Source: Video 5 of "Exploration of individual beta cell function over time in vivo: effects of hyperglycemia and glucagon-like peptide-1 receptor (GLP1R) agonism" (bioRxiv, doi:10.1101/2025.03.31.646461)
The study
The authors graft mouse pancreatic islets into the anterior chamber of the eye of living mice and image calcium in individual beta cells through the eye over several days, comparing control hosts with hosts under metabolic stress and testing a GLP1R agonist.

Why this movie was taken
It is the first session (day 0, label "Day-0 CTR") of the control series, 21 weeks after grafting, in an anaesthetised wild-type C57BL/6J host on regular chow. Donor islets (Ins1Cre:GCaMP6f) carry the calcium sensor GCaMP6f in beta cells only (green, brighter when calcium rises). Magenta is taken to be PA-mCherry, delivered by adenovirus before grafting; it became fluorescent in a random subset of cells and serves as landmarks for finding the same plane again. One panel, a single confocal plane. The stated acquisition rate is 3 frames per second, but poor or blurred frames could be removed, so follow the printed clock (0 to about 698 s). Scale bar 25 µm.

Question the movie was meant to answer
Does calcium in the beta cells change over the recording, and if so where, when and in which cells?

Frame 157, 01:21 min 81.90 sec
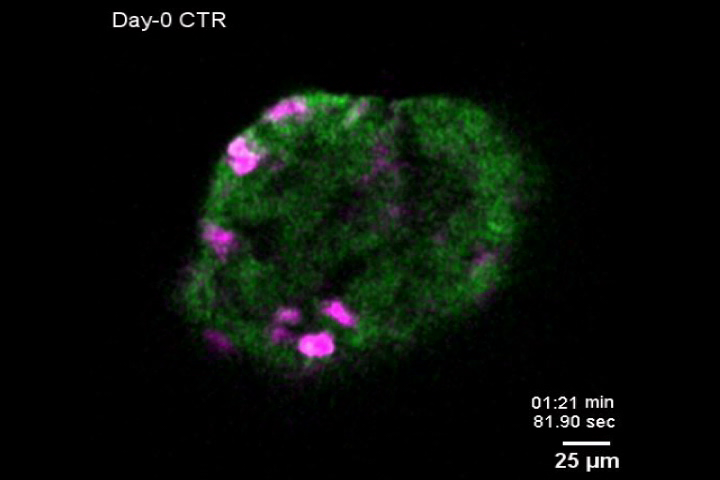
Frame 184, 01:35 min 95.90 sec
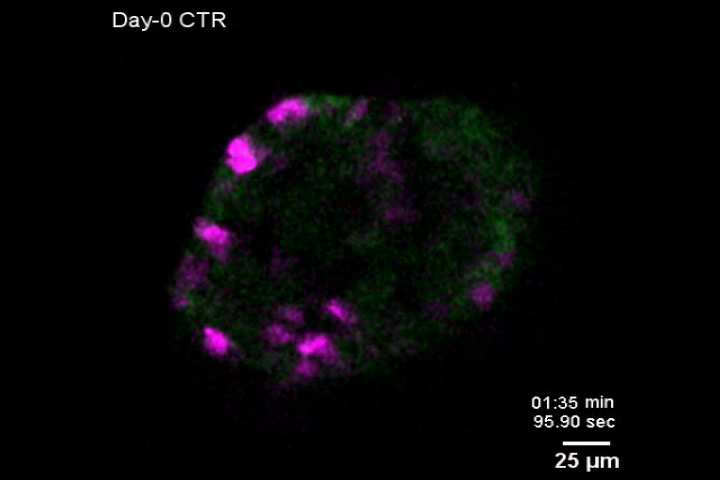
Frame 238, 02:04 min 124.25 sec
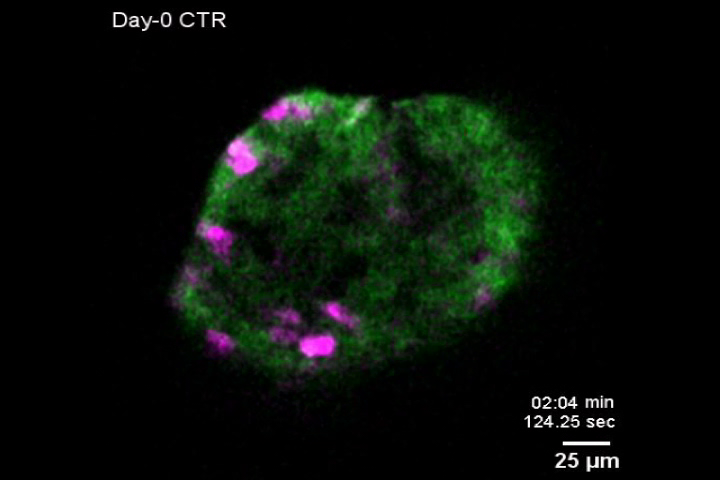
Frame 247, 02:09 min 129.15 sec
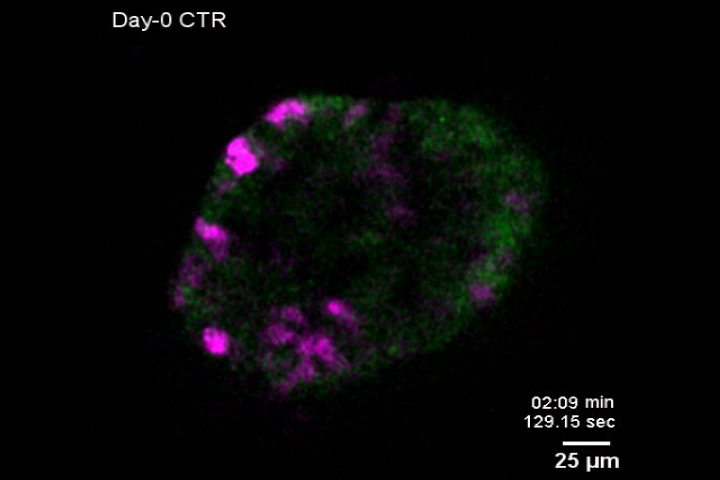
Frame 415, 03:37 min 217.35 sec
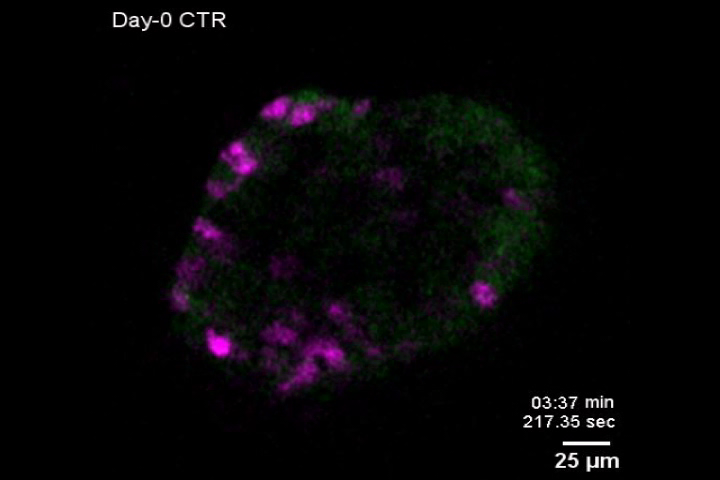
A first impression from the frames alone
The islet looks bilobed, and its two pulse-starting sites lie on opposite sides of an internal seam. Seen: the upper edge has a notch, and in active frames (157, 238, 448, 836, 874, 912) a narrow low-GCaMP6f band runs inward from it. The band separates a far-side crescent from the main upper-left body, and several weak PA-mCherry cells lie along it. Pulses start at the far rim or at the upper left, one site on each side of the band, and the fifth pulse rose at both sites together. Background: PA-mCherry was delivered by adenovirus before grafting, which labels surface cells most easily. Inference: PA-mCherry cells along an internal band could mark a former outer surface. The graft may be two fused islets, or one folded islet, each with its own excitable site and coupled across the seam. That would explain two competing starters without needing special leader cells. A large vessel or septum entering at the notch is the main alternative.

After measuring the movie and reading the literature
Calcium activity drops across an islet's inner seam
One grafted islet has a dark cleft running in from a surface notch, and when its right side is the more active, calcium activity on average drops at that cleft in 4 of 4 recordings of this islet; when the left side leads there is no reliable drop there, and the films cannot tell whether the islet is two fused ones.

Two limits come first. All four recordings are of one islet, and the drop in activity at the seam appears in one direction only.

The seam itself is real. The focal plane swings continually, so I sorted frames by depth. A dark band then runs inward from the upper notch for about 60-70 um, with green mostly at 0.2-0.5 of the flanking tissue. Weak magenta lines its left side. It stops above the lower edge, and the notch closes in the smallest section, so in the planes sampled the islet is grooved rather than divided. The band is clear again on days 1 and 8 and faint on day 7.

The starting sites hold in outline. On day 0, of eight waves, three clearly begin at the far rim, two at the upper left and one on both sides. Timing is weaker: across four sessions only 13 of 68 lags exceed 1.6 s, 8 far-first and 5 near-first, and several day-7 waves were first detected near the top, at neither site. The paper marks far-rim leaders only.

The key test was a delay at the seam. One late pulse lit only the far side, and another stayed there for about 14 s, with rim activity ending near the notch. But away from the surface that front stood about 35 um short of the band, and it also faded along the lower rim, where there is no band. These two events do not prove a barrier.

Pooling is stronger. When the far side is the more active, activation steps by 0.17-0.30 across the band in 4 of 4 sessions (70 events), against a median of 0.04-0.07 elsewhere. When the near side leads (41 events) there is no reliable step in any session. The two directions were sampled at different depths, a depth-matched test was not run, and I chose the band position after seeing the profiles.

I read the band as a cell-poor vessel or septum that may thin coupling; that cause is untested. The paper says vessels look dark, and host cells rebuild vessels and capsule in eye grafts. Fusion stays possible, since the virus favours surface cells, but a groove open to the present surface explains the magenta line equally well. It does not follow that leader cells are unnecessary: changing peripheral origins are already known in isolated islets. What may be new is the step at a fixed internal band. A z-stack with labelled vessels, imaging at fixed depth, and the same test in other islets would decide it.

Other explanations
(a) Two fused islets, or one folded islet: about 15%. For: notch, magenta line, one starting side on each flank, far-only events; adenovirus favours cells 1-2 deep. Against: the groove opens to today's surface, so no fusion is needed; magenta cells lie at other interior points; the cleft is incomplete; some day-7 waves were first detected near the top, at neither site; no step for near-led events.
(b) No coupling change: the step comes from a cell-poor gap, out-of-plane blur, depth swings, or a fall with distance from a stable far-rim starter: about 20%. For: low signal in the trough; the two directions were sampled at different mean depth scores (day 0: 12 and -19; day 8: -27 and 35); near-led steps peak elsewhere (x=457 day 0, 346 day 1, 271 day 7, 211 day 8). Against: 4 of 4 sessions, the trough itself is skipped, and the largest step lay within 10 um of the band in 97, 54, 71 and 61% of resamples.
(c) An excitability gradient with the band coincidental: about 5% as sole cause, likely a contributor.

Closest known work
Nearest: PMC11820133 (opened), 3D imaging of isolated islets; leaders lie at the periphery and the wave axis turns in 57% of 25 islets. Same: several peripheral origins in one islet. Left as new: an average activity step at a fixed internal band in one graft over eight days; the passages read tie wave origin to glucokinase and chance, and name vessels only as a possible influence. PMC8118513 (opened): model in which small subpopulations have little effect on wave propagation; no anatomical boundary in the passages read. PMC6890581 (opened): host cells rebuild vessels and capsule of eye grafts, which fits a vessel or septum; no fusion in the passages read. PMC5743929 (not opened, abstract opening): uneven coupling fits beta-cell waves. Searches for fused grafts and islet compartments showed nothing matching in titles and openings.

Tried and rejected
The top-edge kymograph failed on the main movie, probably because printed text set the contour threshold; its numbers are not used. First-region maps were too coarse for many waves, but their contrary hints are reported. Single-step edge fits: 16 of 27 far-led day-0 frames at x 392-412, but broad spreads in the other sessions, and near-led day-0 edges mostly elsewhere (2 of 21 in that range). The band position was chosen among several green troughs after seeing profiles, so ranks are optimistic. The far-led class also holds frames where the far side outlasts the other, not only onsets. No duplicate frames among those kept. Frames used were every third or fourth of each file.

